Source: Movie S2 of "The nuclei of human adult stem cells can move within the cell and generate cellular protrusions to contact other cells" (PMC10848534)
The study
The authors culture mesenchymal stem cells from human bone marrow (hBM-MSCs), switch them to a neural induction medium, and use live imaging and staining to follow cell shape and the shape and position of the nucleus.

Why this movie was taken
It is the basic phase-contrast record of cells in induction medium (500 nM retinoic acid and 1 mM dibutyryl cAMP, after 2 days in serum-free medium). Cells in these experiments were transfected with histone H2B-GFP, but this movie is described as phase contrast only, so no colour reports the nucleus. Single panel, 40X objective, one image every 10 min within the first 70 h after induction medium was added. The printed clock appears to restart every 24 h, so the last reading, 22:20, is probably about 70 h 20 min. Scale bar 14.8 µm. Arrows are added by the authors to mark cells or features of interest. The bright curved lines are not identified in the paper.

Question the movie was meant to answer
What happens to the shape and surface of the cells over time in neural induction medium?

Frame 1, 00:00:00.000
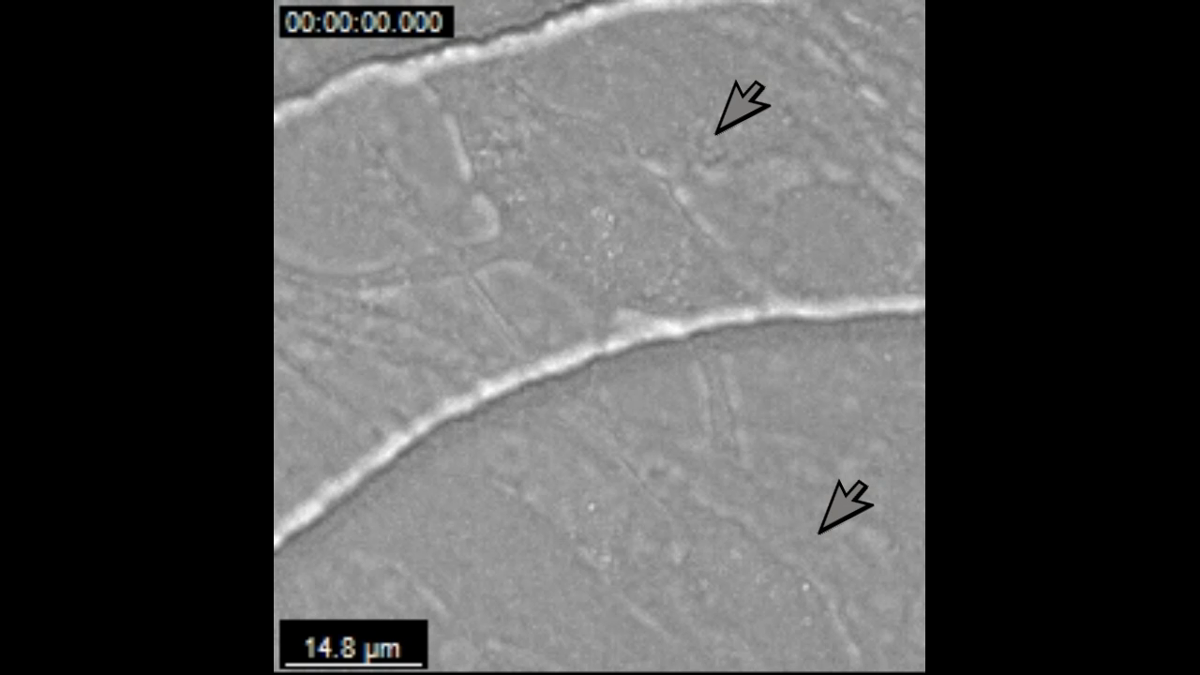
Mesenchymal stem cells from human bone marrow normally spread thinly on their substrate. Integrin adhesions hold them down, and contractile actin-myosin bundles pull against those anchors, so cell shape reflects a balance between adhesion and tension that also bears on the nucleus. The induction medium pushes on this system in two ways. Retinoic acid enters the nucleus and acts through retinoic acid receptors to change transcription, over hours to days. Dibutyryl cAMP crosses the membrane and activates protein kinase A, which in other cells dampens RhoA signalling and loosens actomyosin within minutes to hours. The experiment asks whether shape and surface then change, and whether any change resembles neural differentiation or mainly cytoskeletal relaxation.

At the start, the cells are still flat and well spread despite two days without serum. They barely retard the light, so their margins are faint and none has the bright halo of a rounded cell. Straight, parallel striations run through them, probably stress fibres or thin membrane folds, and clusters of small granules, probably vesicles and other organelles, mark thicker cytoplasm. Faint oval outlines could be nuclei, but without a visible H2B signal I can't confirm that. The long bright curves are unidentified, so I don't treat them as cell processes.

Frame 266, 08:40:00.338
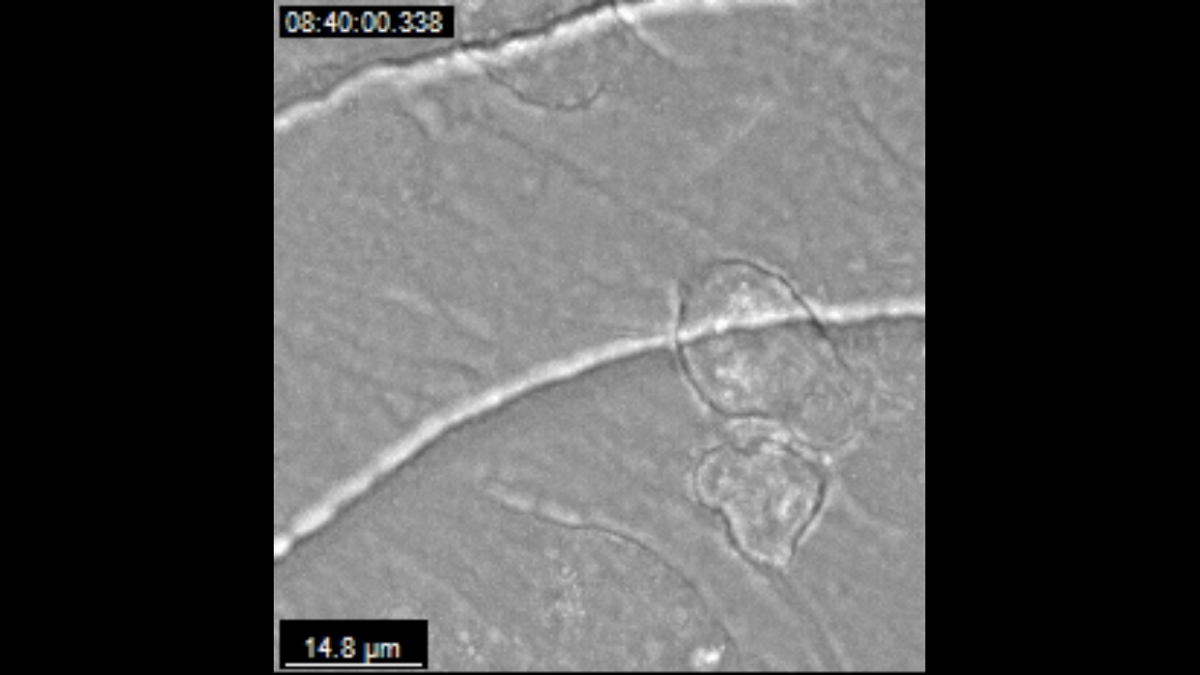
Both flat cells marked by the authors pull in their thin sheets and become compact, probably because adhesions let go and the actin-myosin cortex draws the membrane inward. The granular cell between the bright curves is triangular with tapering tails by 04:20 and round-backed with a sharp edge by 05:50. The tails appear as the body shrinks, which fits retraction better than neurite outgrowth. The second, smaller cell rounds up in place: an arced margin closes round its granular cytoplasm from about 01:40, and it is a compact ball by 03:00. In earlier work most such cells became spherical within 12 h of induction (PMC9712539). Protein kinase A acting on RhoA could explain change within hours, but nothing here reports either.

The smaller cell moves mainly after 04:20, meets its neighbour by 07:20, and carries notches and two bulges that the authors mark. From about 06:40 the larger cell pushes out a smooth lobe beside it, clear of granules. That lobe could be cytoplasm squeezed through weak cortex or a nucleus pressed against the edge. Stress or early death remains possible, but neither cell has disintegrated.

The larger cell straddles a bright curve without visibly bending it, and striations persist where cytoplasm withdrew, so some may belong to the substrate or other flat cells.

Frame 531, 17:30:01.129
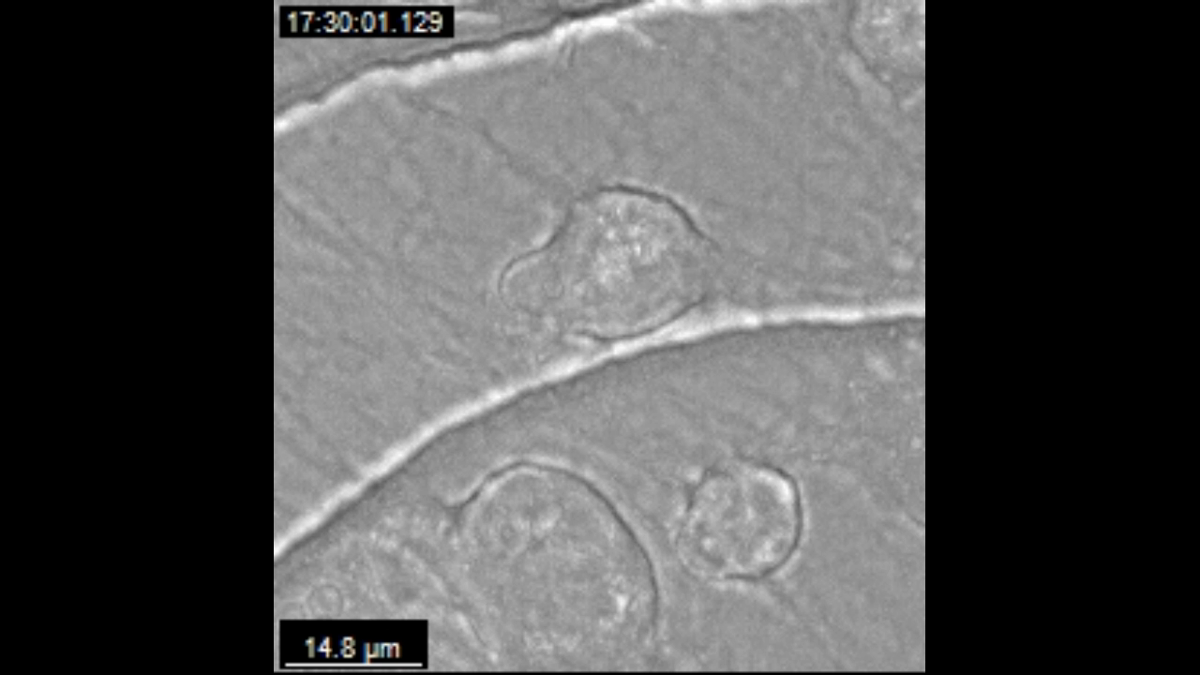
The compact cells keep moving and reshaping their surfaces instead of settling into a neural form. The larger cell's clear lobe holds one central spot from 09:20, narrows to a finger by 10:40 and touches the smaller cell, while the granular body crosses the bright curve by about a body width. The finger then shortens after 11:50, and from 13:10 a lobe stands nearer the body's other flank, where it lasts to 17:30 and again shows a spot by 16:50. Blebs in other cells usually come and go within minutes, so a spotted lobe lasting hours is more likely an off-centre nucleus with its nucleolus. In H2B-labelled cells under similar induction, moving nuclei push out transient protrusions of this kind (PMC9712539); nothing labels the nucleus here.

The smaller cell stays nearly in place while turning round, lobed, angular and round again, so it remains mechanically active and early death looks less likely.

The broad granular cell beside it gains a sharper, domed margin from 11:40, suggesting that it too is thickening. No neurite-like process lasts. Cells cross the curve, so it isn't a strict barrier, though the wedge at the larger cell's edge suggests contact.

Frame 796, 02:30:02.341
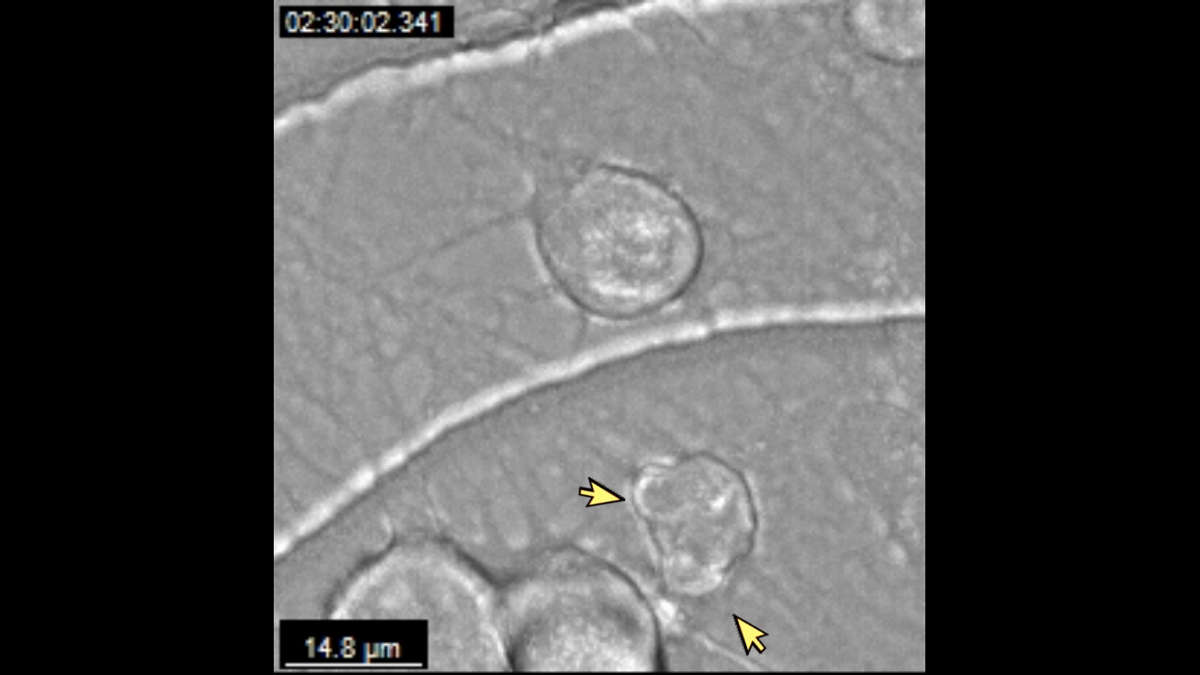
Rounding now involves several cells, and the rounded cells keep remodelling their surfaces. The broad granular cell pulls its margin into a steep dome by 19:10 and meets the smaller cell. It then shifts away, and by 23:30 two domes sit side by side. The second probably came from the flat granular cytoplasm next to it; I see no cleavage furrow, but division isn't excluded. Another cell, beyond the larger one, has also rounded by 20:30.

The larger cell's lobe swings to another side between 17:40 and 18:40, shortens after 20:00 and merges with the body by about 20:50. That is what an off-centre nucleus would do on moving round the edge and then inward, although cortex regaining control of a bulge could look the same. The cell then alternates between pointed and round. Its present tip, with a faint line beyond, could be a retraction fibre or an early process.

The smaller cell carries two lobes, both marked by the authors, and becomes increasingly creased. Two lobes could be two parts of a lobed nucleus, which earlier work saw in these cells (PMC9712539), or uneven cortical tension. It stays intact, which argues against rapid death.

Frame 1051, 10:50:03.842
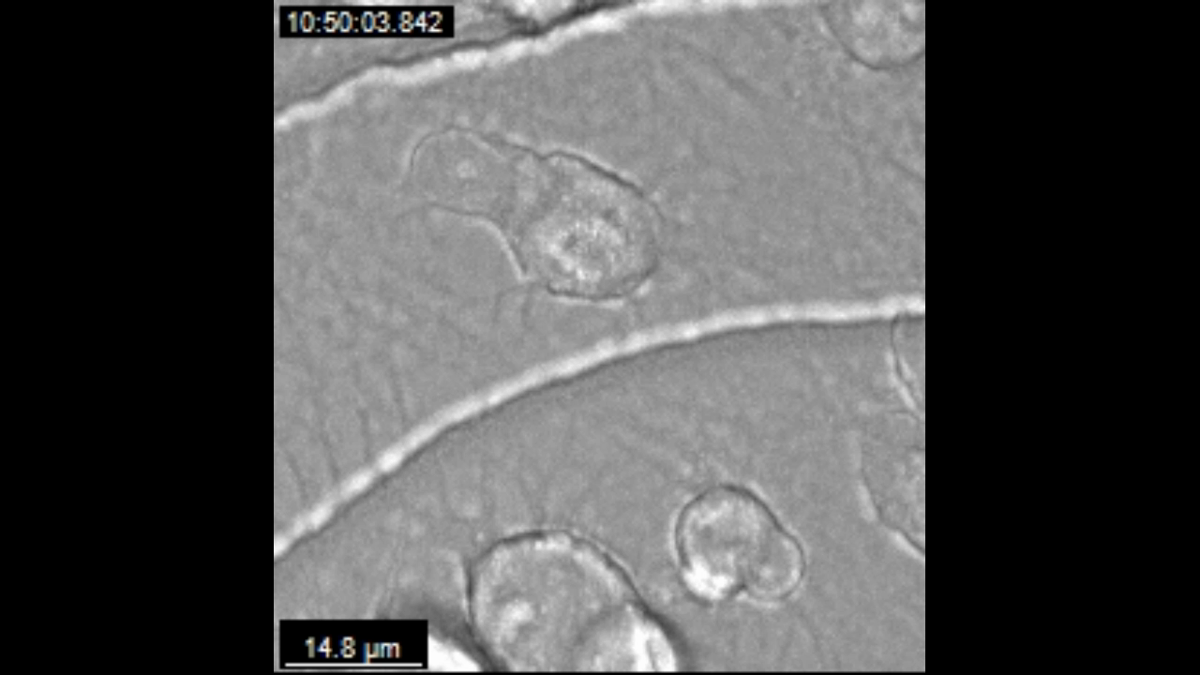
The larger cell now keeps a single lobe for hours and swings it round its body. A low bulge at 04:00, on the side that carried the tip, becomes a blunt finger by 06:40, turns sideways by 09:30, and is broader at 10:50. The same kind of granule sits in it from 05:00 onward, which suggests one persistent structure rather than successive blebs. This is probably the nucleus, with a nucleolus, moving along the edge and lifting the membrane, as H2B-labelled cells of this type do (PMC9712539). Its width, blunt end and mobility argue against a neurite.

The smaller cell's paired lobes travel steadily round its edge, nearly a full turn between 04:00 and 10:50, or roughly 45 degrees an hour. A refractile rod inside turns the same way, yet a thin thread at its foot holds its place from 06:00. So the contents seem to turn inside an anchored margin, which fits a moving two-lobed nucleus better than the whole cell spinning on loosened adhesions; a travelling zone of weak cortex remains possible.

One rounded neighbour slides away, while the other seems to flatten around 05:20 and dome up again by 08:00, so rounding may be reversible.

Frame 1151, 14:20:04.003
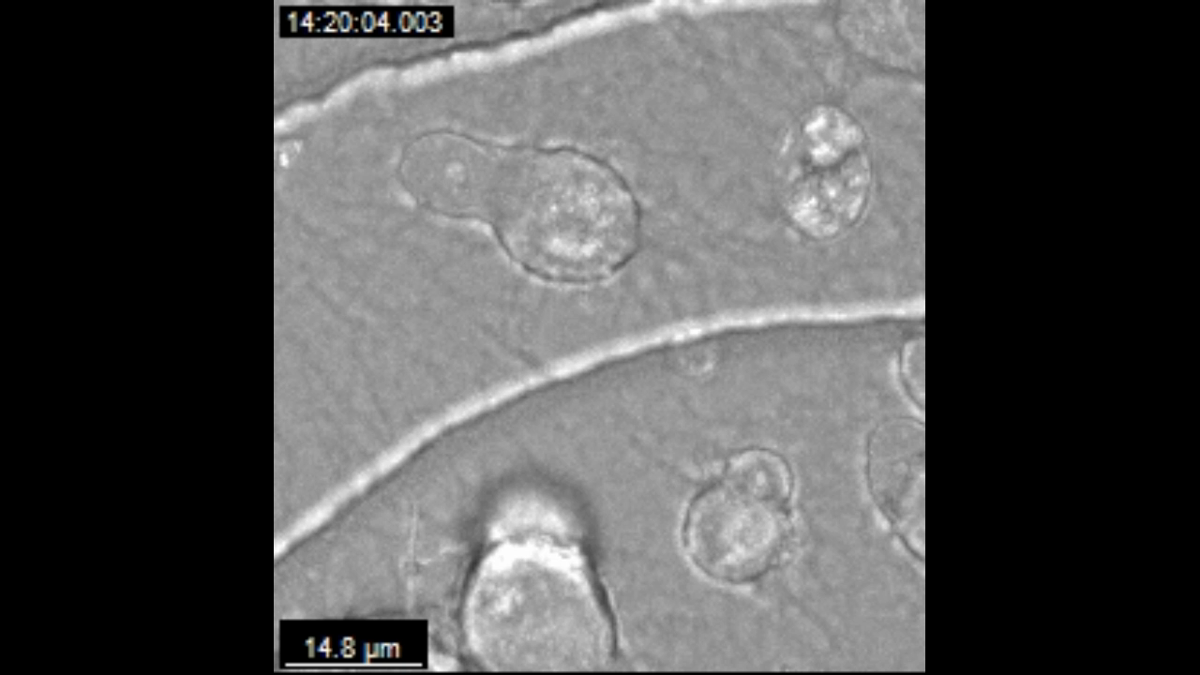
The larger cell holds its lobe throughout, which again argues against cytoplasm simply squeezed through weak cortex. The flattened web beside it is gone by 11:30, leaving a rounded lobe on a broad neck. The lobe is clear, about 8 to 9 µm wide, with one persistent central spot, while the coarse granules stay in the body. In companion recordings of H2B-GFP cells under induction, clear spotted lobes like this are filled by the nucleus, so this is most likely an off-centre nucleus with its nucleolus pushing out the membrane. This cell itself shows no nuclear signal.

The smaller cell's lobe, also carrying a spot, travels about a quarter turn by 13:10, broadens into a pear shape, then is pinched again at 14:20. The domed neighbour changes faster: a steep, refractile bulge, its own or an overlying cell's, shifts repeatedly around it.

A swollen, thin-walled body 15 to 17 µm across appears beside the larger cell at 13:50, with its vesicles crowded to one side of a clear space. By 14:20 it has collapsed to a cleft, vesicle-packed remnant of about 9 by 15 µm. It probably arrived afloat as a dying cell whose swollen part then burst or emptied; division wasn't seen.

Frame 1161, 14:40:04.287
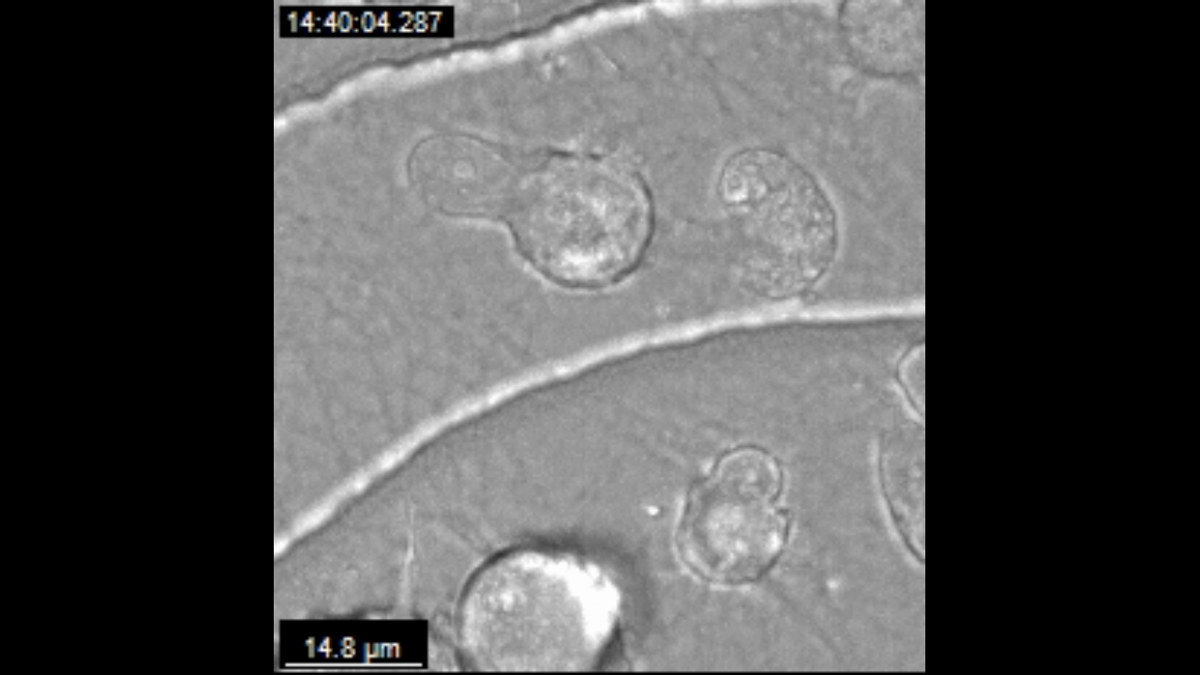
The neighbouring cells change within minutes, while the larger cell keeps its lobe, spot and neck almost unchanged. Blebs in other cells usually come and go within minutes, so this stability again favours a lobe held up from inside, most likely by the nucleus, though nothing here labels it.

The vesicle-packed body beside it, already collapsed from its swollen form, curls into a crescent by 14:30. By 14:40 it lies as a low, kidney-shaped sheet with finer granules, closer to the larger cell. It goes from about 9 by 14 µm to 12 by 16 µm and loses most of its refractility within 10 min. A sudden loss of optical density without an active, spreading margin fits a dying cell that has emptied and settled better than a living cell adhering, although rapid flattening isn't excluded. A round zone with a concentric spot near one end could be what remains of its nucleus.

The domed neighbour's steep bulge swings toward the smaller cell and merges into a rounder outline, consistent with a travelling zone of weak cortex or a rolling overlying cell. The smaller cell keeps its pinched lobe, but its body margin becomes more notched, probably through uneven cortical tension.

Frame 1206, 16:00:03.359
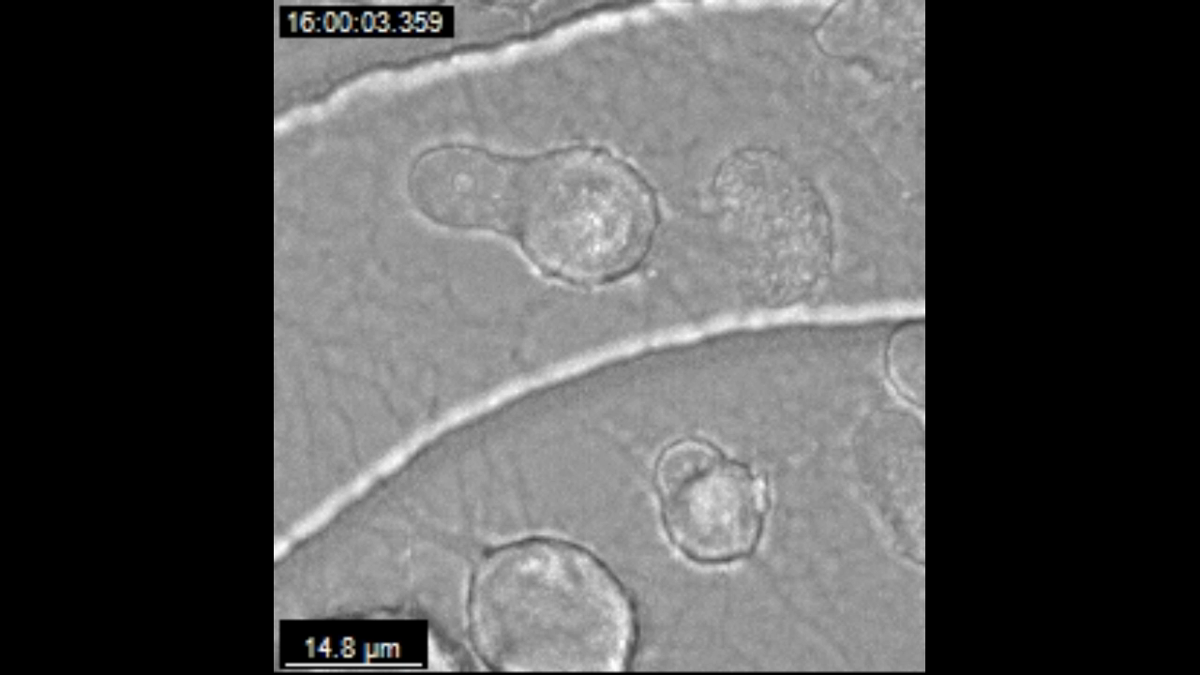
The domed neighbour now loses height, while the larger cell still holds its lobe. The dome takes in its refractile bulge, which shrinks and shifts between 14:50 and 15:10 and is nearly gone by 15:20, leaving a smoother, less refractile round cell. Reabsorption with cortical retightening fits this best, although an overlying cell could have settled or slid away.

The smaller cell's lobe opens broadly into the body around 15:10, is pinched again by 15:40, and ends about an eighth of a turn further round. A constriction that relaxes and re-forms suggests changing cortical tension round a mobile nucleus, rather than division.

The larger cell's body tapers, then rounds again, without displacing the lobe or its central spot. This independence still fits an off-centre nucleus.

The kidney-shaped cell loses its coarse vesicle cluster and margin contrast, yet scarcely gains area, and its round spotted zone stays put. It advances no margin, so this looks like a settled cell losing density, perhaps through a leaky membrane, rather than one spreading.

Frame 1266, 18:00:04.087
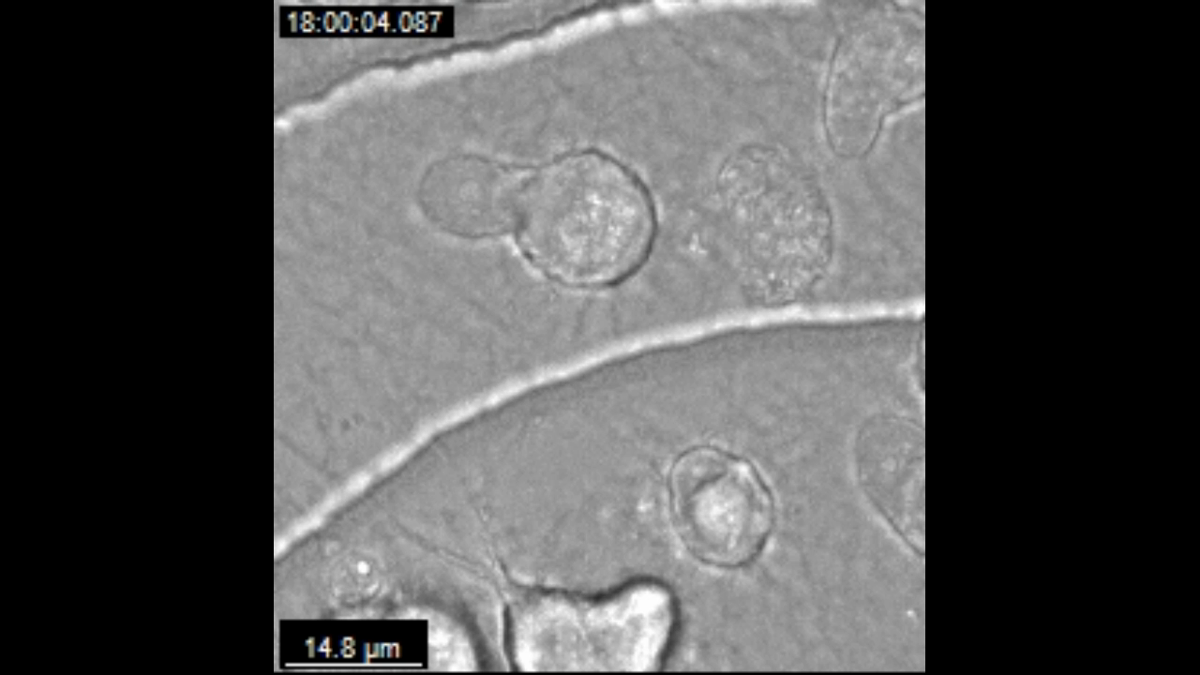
The domed neighbour is now pulled between regained tension and its remaining anchors. It stays round until 16:30, elongates by 16:40, and has a steep refractile bulge again on the side toward the smaller cell by 17:10. From 17:20 its body draws back while one corner stays fixed, and by 18:00 fine threads run from that corner and the margin is concave. These look like retraction fibres under load rather than neurites, since they lengthen as the body withdraws. The returning bulge suggests repeated cortical yielding, though I still can't exclude an overlying cell. A separate round body, about 5 µm wide with a bright spot, rests against the next dome from about 17:10 and shifts along it, probably a loose fragment.

The smaller cell stays pinched until 17:20, then its lobe and body share one smooth outline by 18:00, with the granular core still distinct. That again argues against division.

The larger cell keeps its lobe and spot while its body rounds and the junction sharpens. At the field's edge, another cell pushes in a blunt finger, mainly after 17:10.

The kidney-shaped cell holds its outline and granule pattern, as an inactive, settled body would.

